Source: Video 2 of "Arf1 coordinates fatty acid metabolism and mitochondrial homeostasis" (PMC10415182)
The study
The authors ask how Arf1, best known for its role in vesicle formation at the Golgi, relates to mitochondrial shape and dynamics and to lipid metabolism. They compare normal yeast Arf1 with a temperature-sensitive mutant, arf1-11.

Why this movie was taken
It is part of the set with normal Arf1, to be compared with the mutant. Live budding yeast express yArf1–GFP (apparently green) and the mitochondrial protein Tom70–mCherry (apparently magenta), shown merged. For 37 °C, cells were shifted for 30 min before imaging. Movies were recorded over 2 min; the frame interval is not given, and the frames shown have no clock or scale bar. The authors' arrows mark events they scored: white for fission, yellow for fusion. The file may hold several clips, with many repeated frames.

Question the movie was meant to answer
Do mitochondria divide or fuse during the recording, and where is the yArf1 signal relative to any such events?

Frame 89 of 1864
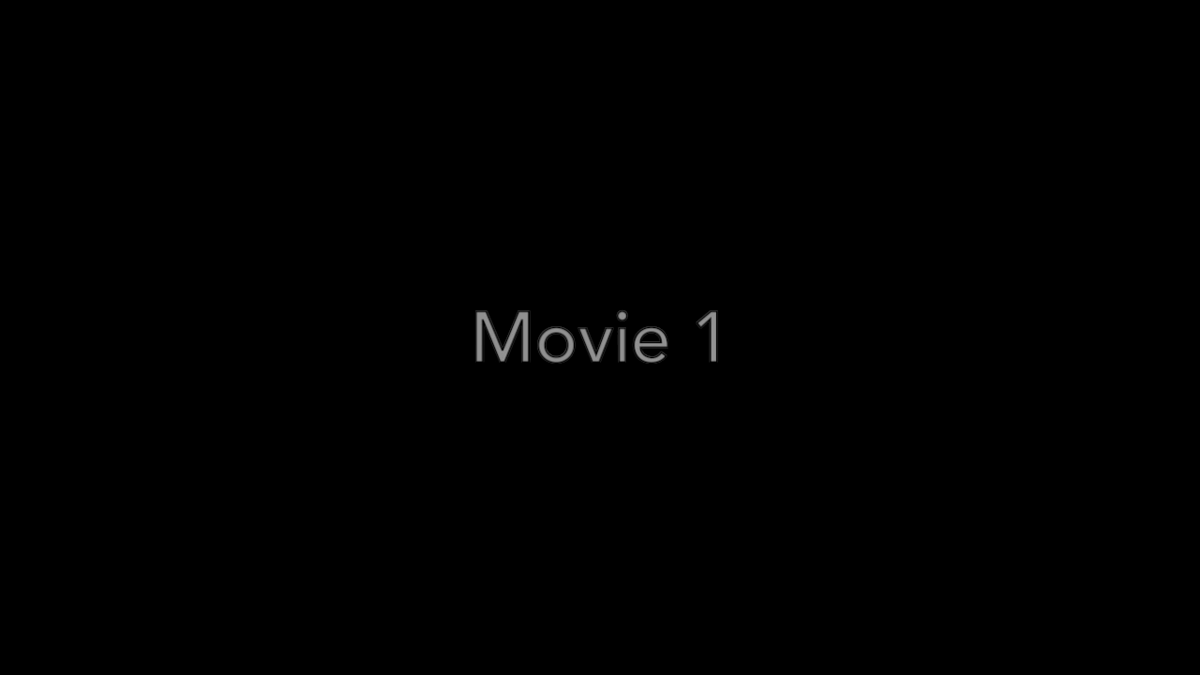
Budding yeast keep their mitochondria as a branched tubular network, much of it beneath the cell cortex, and balance division against fusion to maintain it. From other work, the dynamin Dnm1, recruited through Fis1 and Mdv1, constricts and cuts tubules, while Fzo1 and Mgm1 join the outer and inner membranes. Tom70–mCherry sits in the outer membrane, so it outlines the tubules; a lost or gained connection suggests fission or fusion, although tubules crossing or leaving focus can look similar.

Arf1 switches between a largely cytosolic GDP form and a membrane-bound GTP form that recruits coats such as COPI. Yeast Golgi cisternae are scattered through the cytoplasm, so many yArf1–GFP puncta are probably Golgi, and some will lie near mitochondria by chance. Arf1 at a site that then divides or fuses, especially if it stays with the moving tubule, would be more telling, though still only a correlation.

This strain carries normal Arf1 and sets the baseline for arf1-11. The opening card names Arf1–GFP, Tom70–mCherry and 37 °C, so these cells were heat-shifted before imaging and their mitochondria should be read as those of warmed cells. Only the card "Movie 1" is on view now, so the state of the network and of Arf1 is still unknown.

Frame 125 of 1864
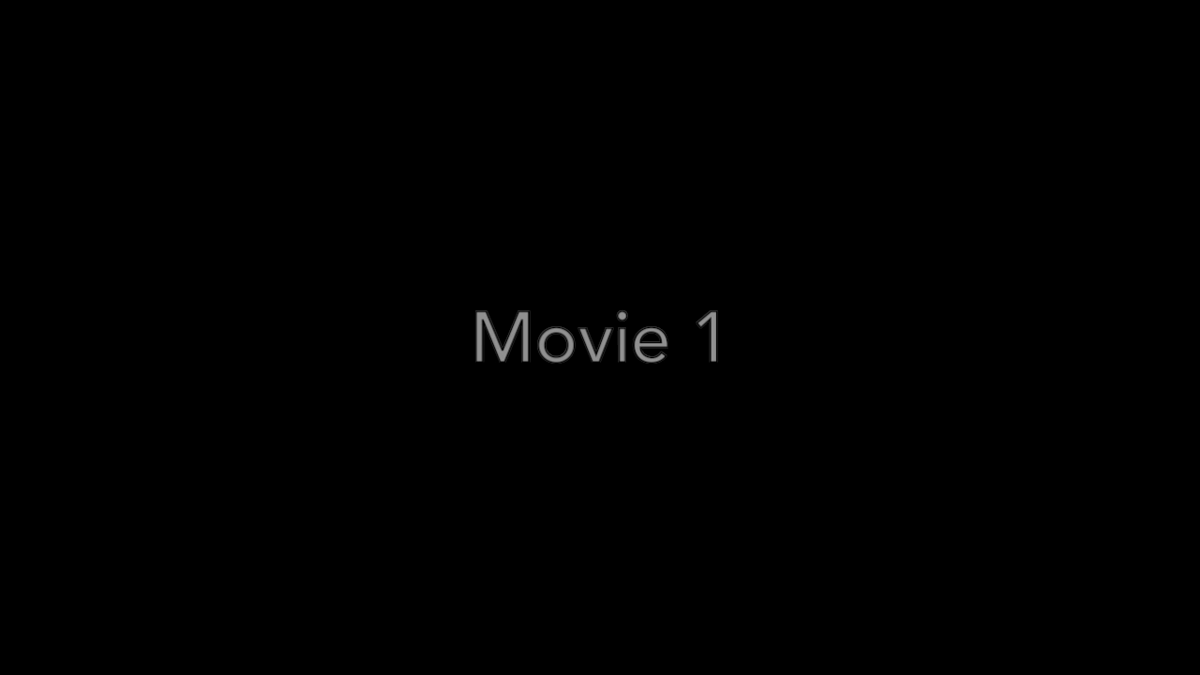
The yeast cells have still not come into view: only the title card fades in and out over this interval, so neither the Tom70-marked mitochondria nor the yArf1 pool can be read, and no fission or fusion can be scored. None of the 2 min of recorded cell time has been shown yet, so this stretch says nothing about how active or quiet the network is.

The first image of the cells will matter most as a reference. Whether the tubules start out connected or already in pieces, and which yArf1 puncta already touch them, decides how any later break or junction should be read. A punctum present at a site before a tubule parts there would fit a role in division, whereas one that arrives afterwards would fit less well.

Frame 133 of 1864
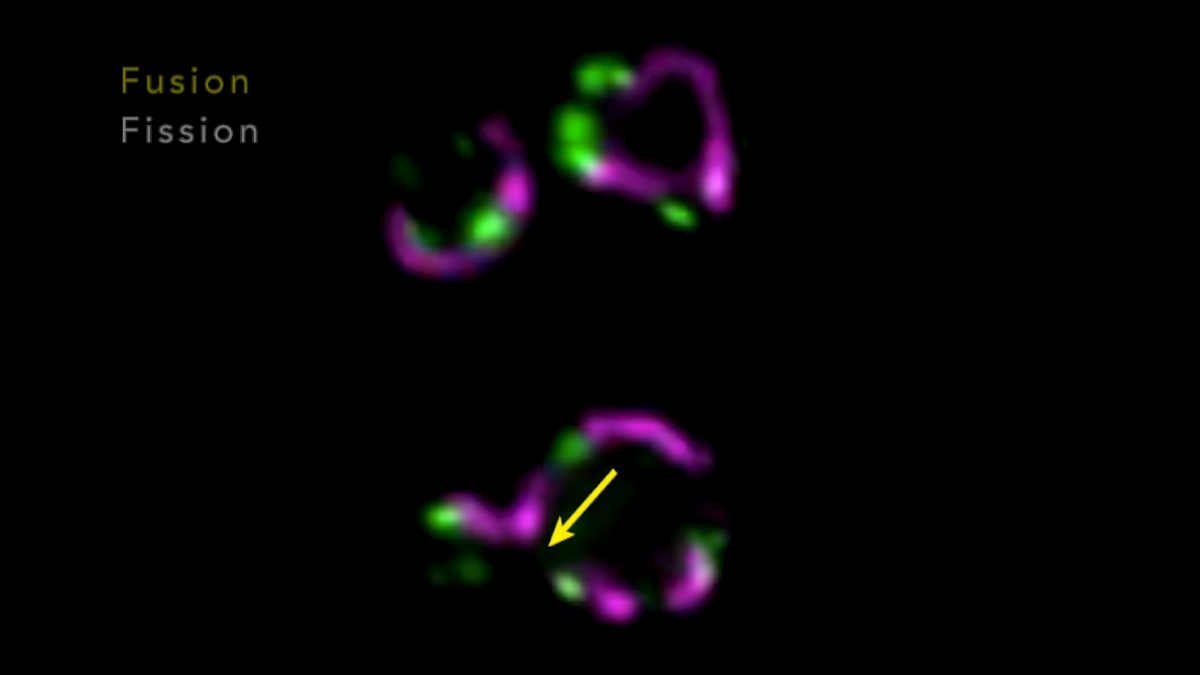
The mitochondria come into view as curved tubules around dark cell interiors, as expected for a network held beneath the cortex. The upper right cell has a nearly closed loop, while the lower cell's Tom70 outline is broken into several segments. Some may be truly separate, others joined outside the focal plane. The tubule extending to one side of the lower cell may lie in a bud or neighbour, since the cell borders are unlabelled; it is continuous with a piece that runs along the main cell's edge.

yArf1 is concentrated in puncta and larger clusters, probably mostly Golgi. Several touch or overlap tubules, often at their ends, though proximity at this resolution does not prove that Arf1 is on the mitochondrial membrane.

The authors' fusion arrow points to a gap in the lower cell, between the near end of that edge piece, where the side tubule joins it, and a lower segment with a yArf1 punctum at its facing end. That places Arf1 beside the site while the ends still look apart; no joining is visible yet.

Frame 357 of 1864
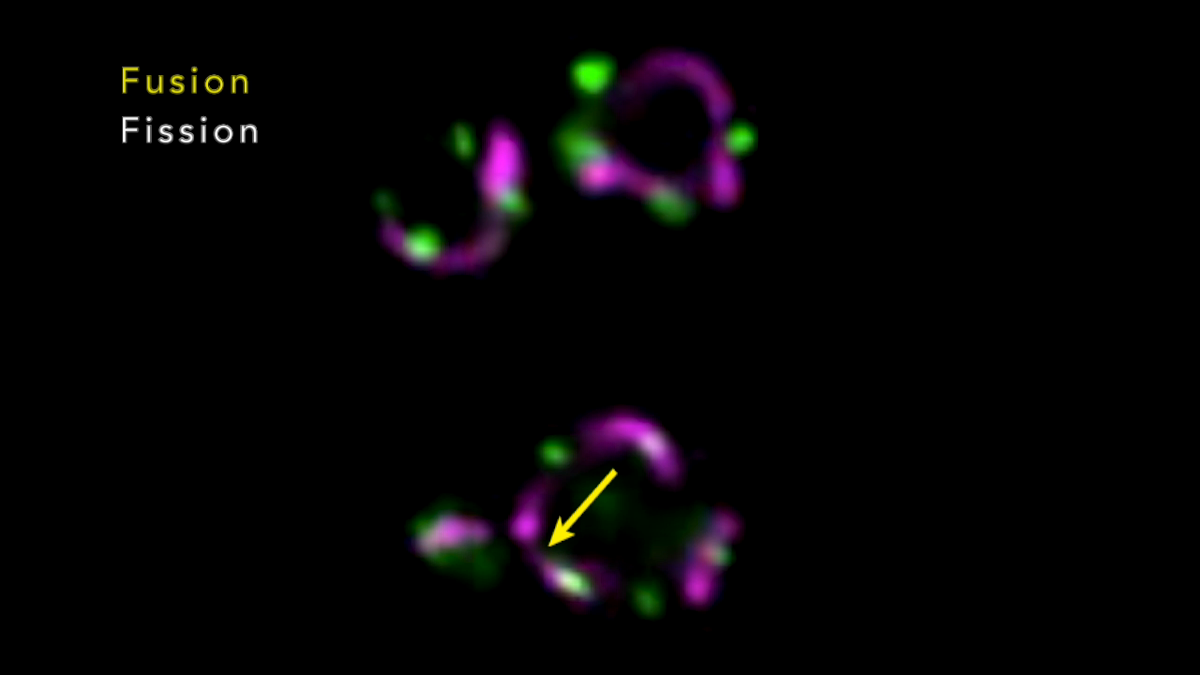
The lower cell's mitochondria rearrange in two steps: a tubule parts, then one of the resulting pieces joins another segment. The side tubule first separates from the piece along the main cell's edge, its Tom70 link falling to nothing within about ten images, which would fit fission, though the authors do not mark it and tilting out of focus could look the same. yArf1 sits at the side tubule's far end, with only very weak signal where it parts.

The edge piece left behind then reaches the lower segment. Tom70 first bridges the gap at the fusion arrow a little past the middle of the clip, and the bridge is still there now. Before contact, yArf1 on the lower segment strengthens by about half and stretches toward the facing end, and it stays there during contact, which fits a role at the site better than late arrival would. Outer-membrane contact alone does not show that the membranes or matrices have merged.

Elsewhere, yArf1 puncta shift and regroup, and one leaves the upper arc's end without an obvious break there.

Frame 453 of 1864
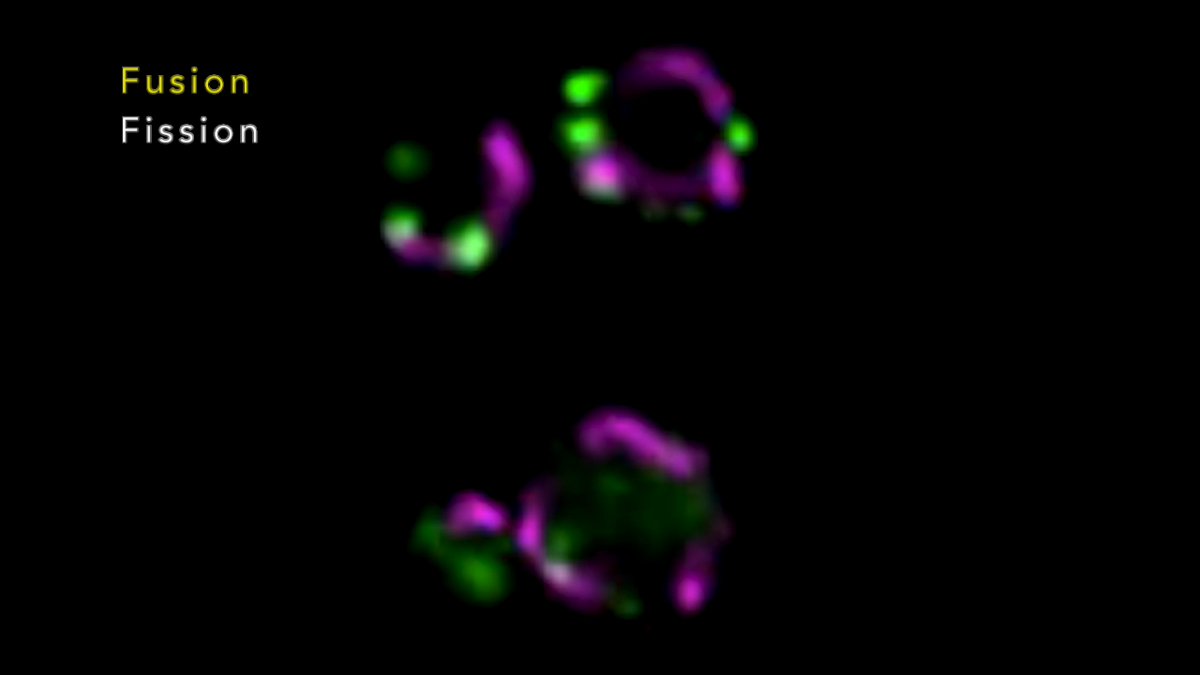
The joined mitochondrion in the lower cell holds together: Tom70 stays continuous across the scored site in successive images after the arrow disappears and the bridge thickens, as a lasting fusion should, rather than a brief touch. yArf1 remains on the lower segment near the new junction but its peak falls to about half, so some Arf1 may leave once the membranes have joined, although a Golgi element drifting out of focus would look the same.

The separated side tubule swings back toward the main cell's edge, and in the last images faint Tom70 spans the gap to its former partner. The authors do not mark this; it may be a touch, a rejoining or overlap. The tubule leaves most of its yArf1 signal behind, so that overlap was at least partly a passing association with a separate compartment, probably Golgi.

In the upper left cell, a bright yArf1 punctum appears at the tubule's bend and shifts along its base without an evident break. In the upper right cell, a steadier punctum flanks a narrowed part of the loop, a possible constriction, but no division is resolved. Arf1 contact alone therefore does not predict remodelling.

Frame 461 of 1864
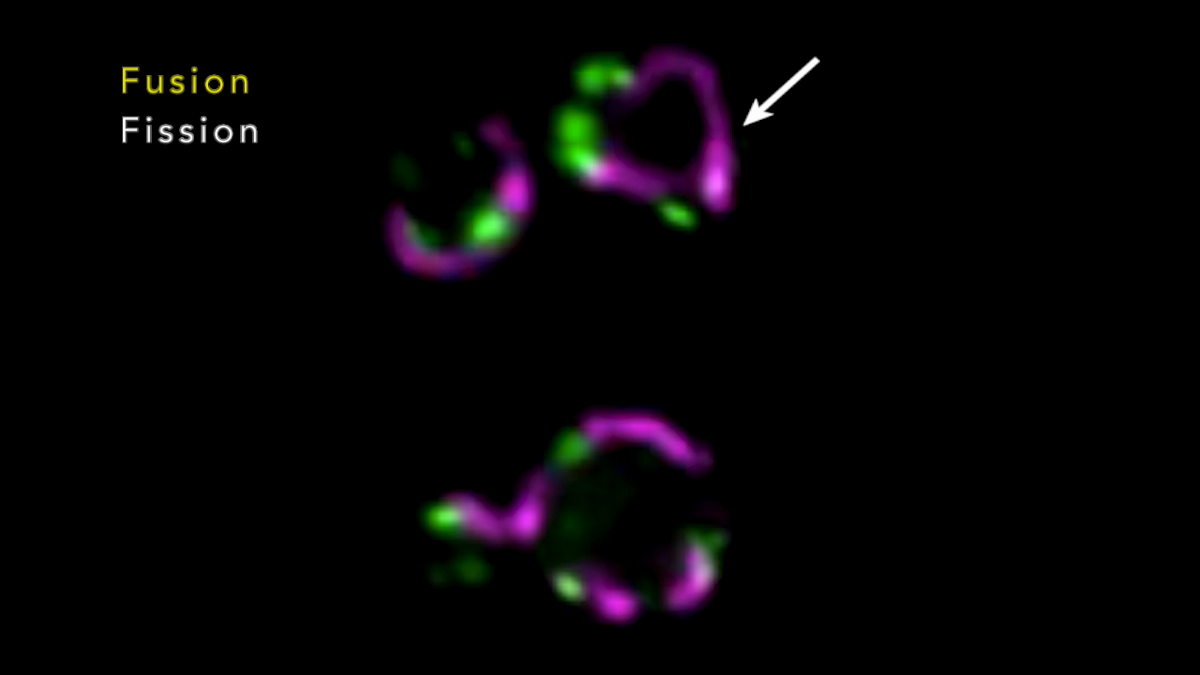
The mitochondria have probably not remodelled here; the recording seems to have restarted to show another scored event. In the lower cell the side tubule is again joined to the edge piece, with yArf1 at its far end, while the lower segment is apart again with a punctum at its facing end. All three cells switching back at once is unlikely, so this should not be read as the fusion reversing.

The useful comparison is therefore early versus late. In the upper right cell, the loop side marked by the authors' fission arrow starts as a thin but continuous Tom70 tubule with no yArf1 punctum at the site. The narrowing I called a possible constriction lies at this same place, with a punctum beside it, so it was probably this division. yArf1 thus seems to come to the site after the start. Whether it arrives before the tubule parts, as a role in division would require, remains to be seen.

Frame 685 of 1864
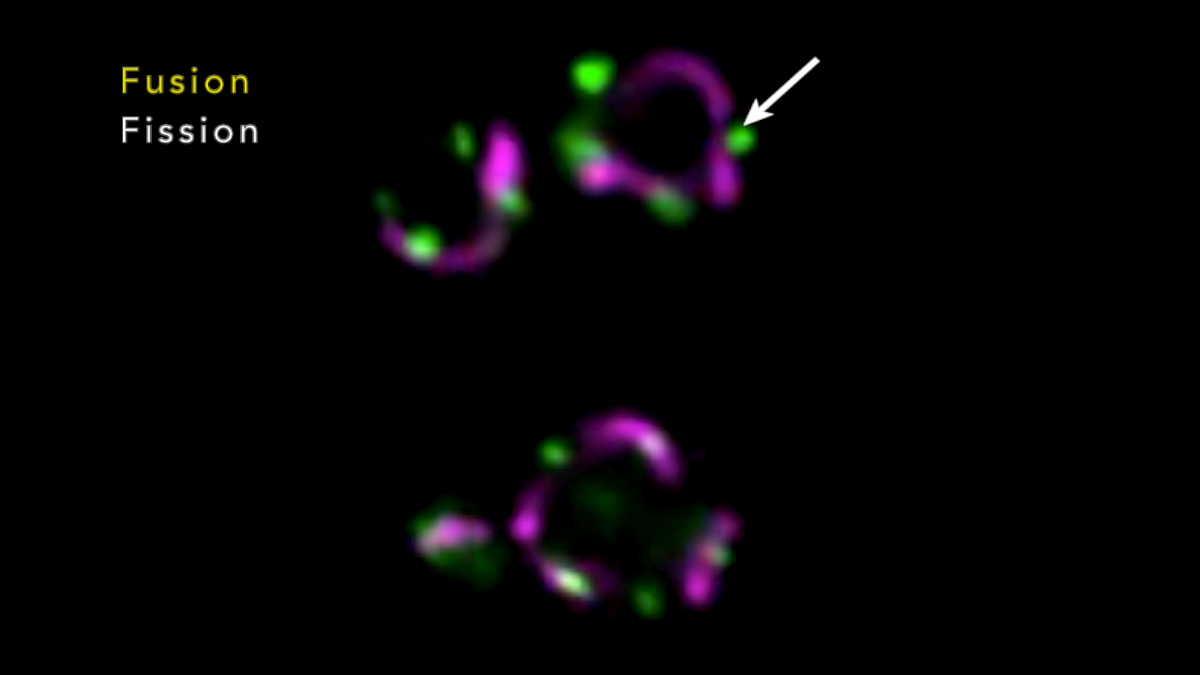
The upper right cell brings yArf1 to the future division site while its mitochondrion is still connected, the order a role in fission would require. A faint punctum appears beside the thick lower part of the loop's side, brightens, then moves up along the tubule over several images to the arrowed site. It therefore seems to travel in as a discrete body, probably a Golgi element or vesicle, rather than build up there from the cytosolic pool.

Until the punctum arrives, Tom70 at the site stays close to the level of the rest of the arc: this stretch is thinner than the thick piece below but not pinched. Within a few images of arrival the signal there drops to about half that of the arc, and the tubule looks pinched beside the punctum, though Tom70 still bridges it and fission is not yet visible. Arf1 could thus come before the constriction as well as the cut, or both could follow something unlabelled. In mammalian cells, Golgi-derived vesicles rich in PI4P contribute to mitochondrial division (PMC10095118); whether yeast do the same is a guess here.

The lower cell repeats its earlier sequence, the side tubule parting and the edge piece then reaching the lower segment, which supports a replay.

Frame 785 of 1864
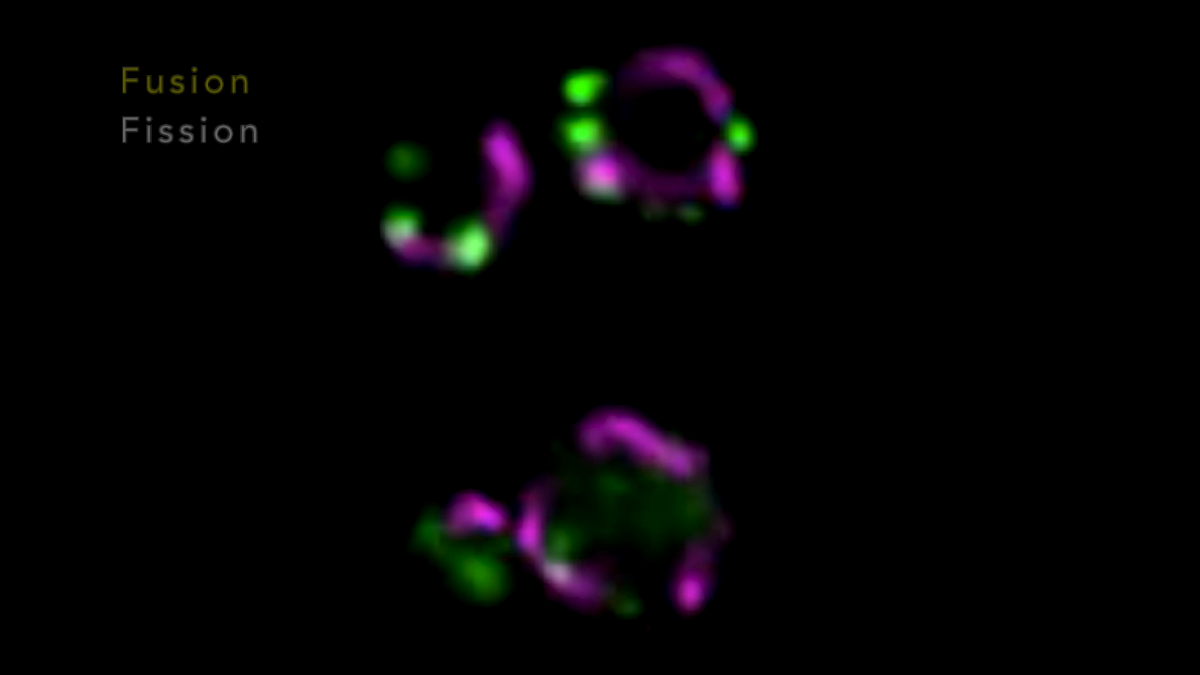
The upper right cell's mitochondrion probably divides here, with yArf1 already at the site. The Tom70 bridge beside the punctum thins from about half the arc's signal to a tenth to a third of it, until the upper arc and the lower piece end on either side of a dim gap. yArf1 stays bright through this change, so it arrives before the apparent break and does not leave at once. That order fits a role in constricting or cutting the tubule, but a bridge too thin or dim to resolve could remain, and the scission machinery, presumably Dnm1, is unlabelled. If the loop's opposite gap is also real, the cut frees the arc as a separate mitochondrion; otherwise it only opens the ring.

The upper left cell supplies a contrast: a bright yArf1 punctum slides from the bend to the tubule's base while Tom70 stays continuous. A passing Arf1 compartment is therefore not enough to divide a mitochondrion; duration of contact, the presence of division machinery or other factors may matter.

In the lower cell, the side tubule again swings away from its yArf1, as in the first showing.

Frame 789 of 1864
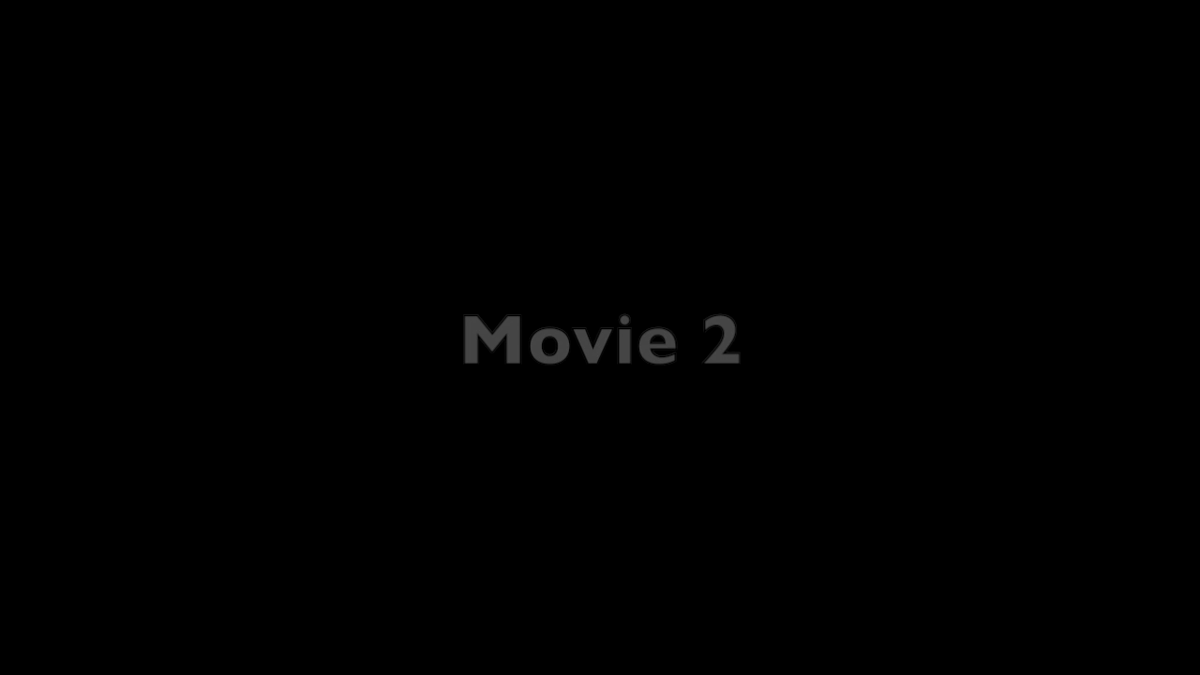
The cells are out of view, so this interval shows no new mitochondrial or yArf1 behaviour. The first set of cells gave one marked fusion and one marked fission, each with yArf1 at the site before Tom70 continuity changed.

The "Movie 2" card shows that clips are numbered within this file, and the opening card had already given 37 °C. Mitochondria carrying normal Arf1 therefore still remodel in the heat, the baseline needed for arf1-11.

The next clip can test whether early yArf1 arrival recurs. Two chosen events cannot show that it is required: the lower cell's side tubule parted with no obvious punctum at the break, although that separation was unmarked and may not have been fission.

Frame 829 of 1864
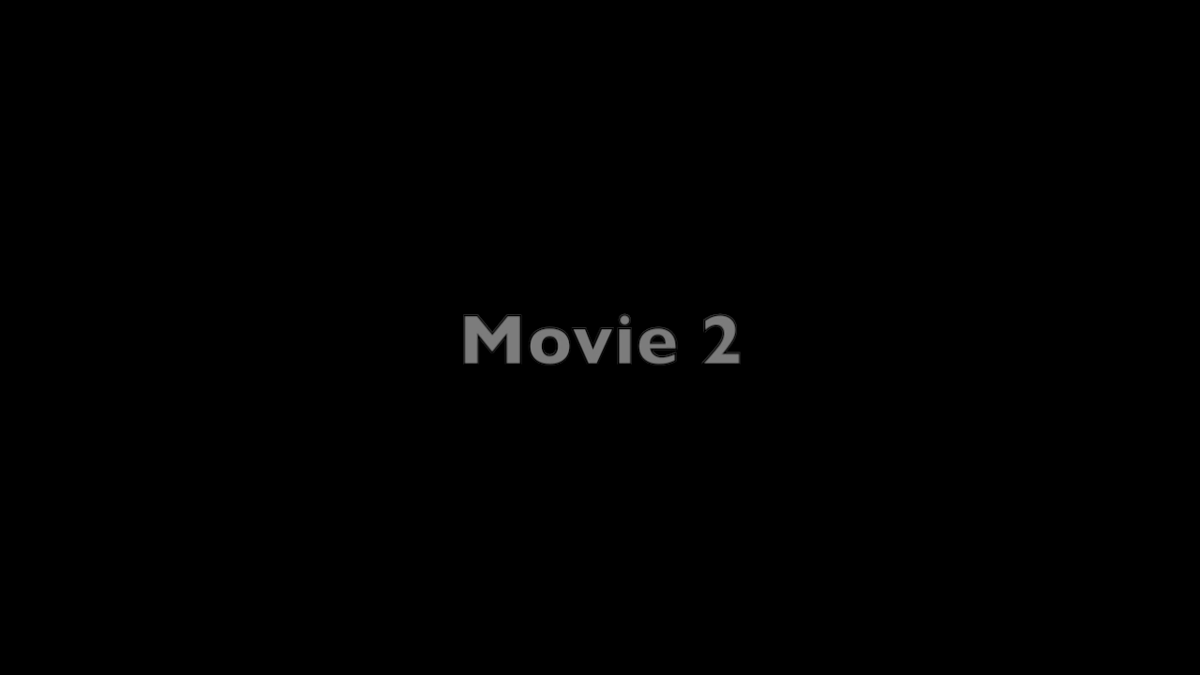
The yeast cells remain out of view while the "Movie 2" card fades in and out, so neither the Tom70-marked mitochondria nor yArf1 can be followed, and no fission or fusion can be scored. The evidence still rests on the two marked events in the first clip.

When cells return, the most informative comparison will be between a scored site and unscored stretches of tubule in the same cells. Golgi elements are numerous and mobile in yeast, so some yArf1 puncta will touch mitochondria by chance. A functional link would be better supported if yArf1 stays at a site through the change in Tom70 continuity, while contacts elsewhere are mostly brief. If a mitochondrion divides or fuses without a nearby punctum, Arf1 would look less like a strict requirement, although a small or out-of-focus pool could be missed.

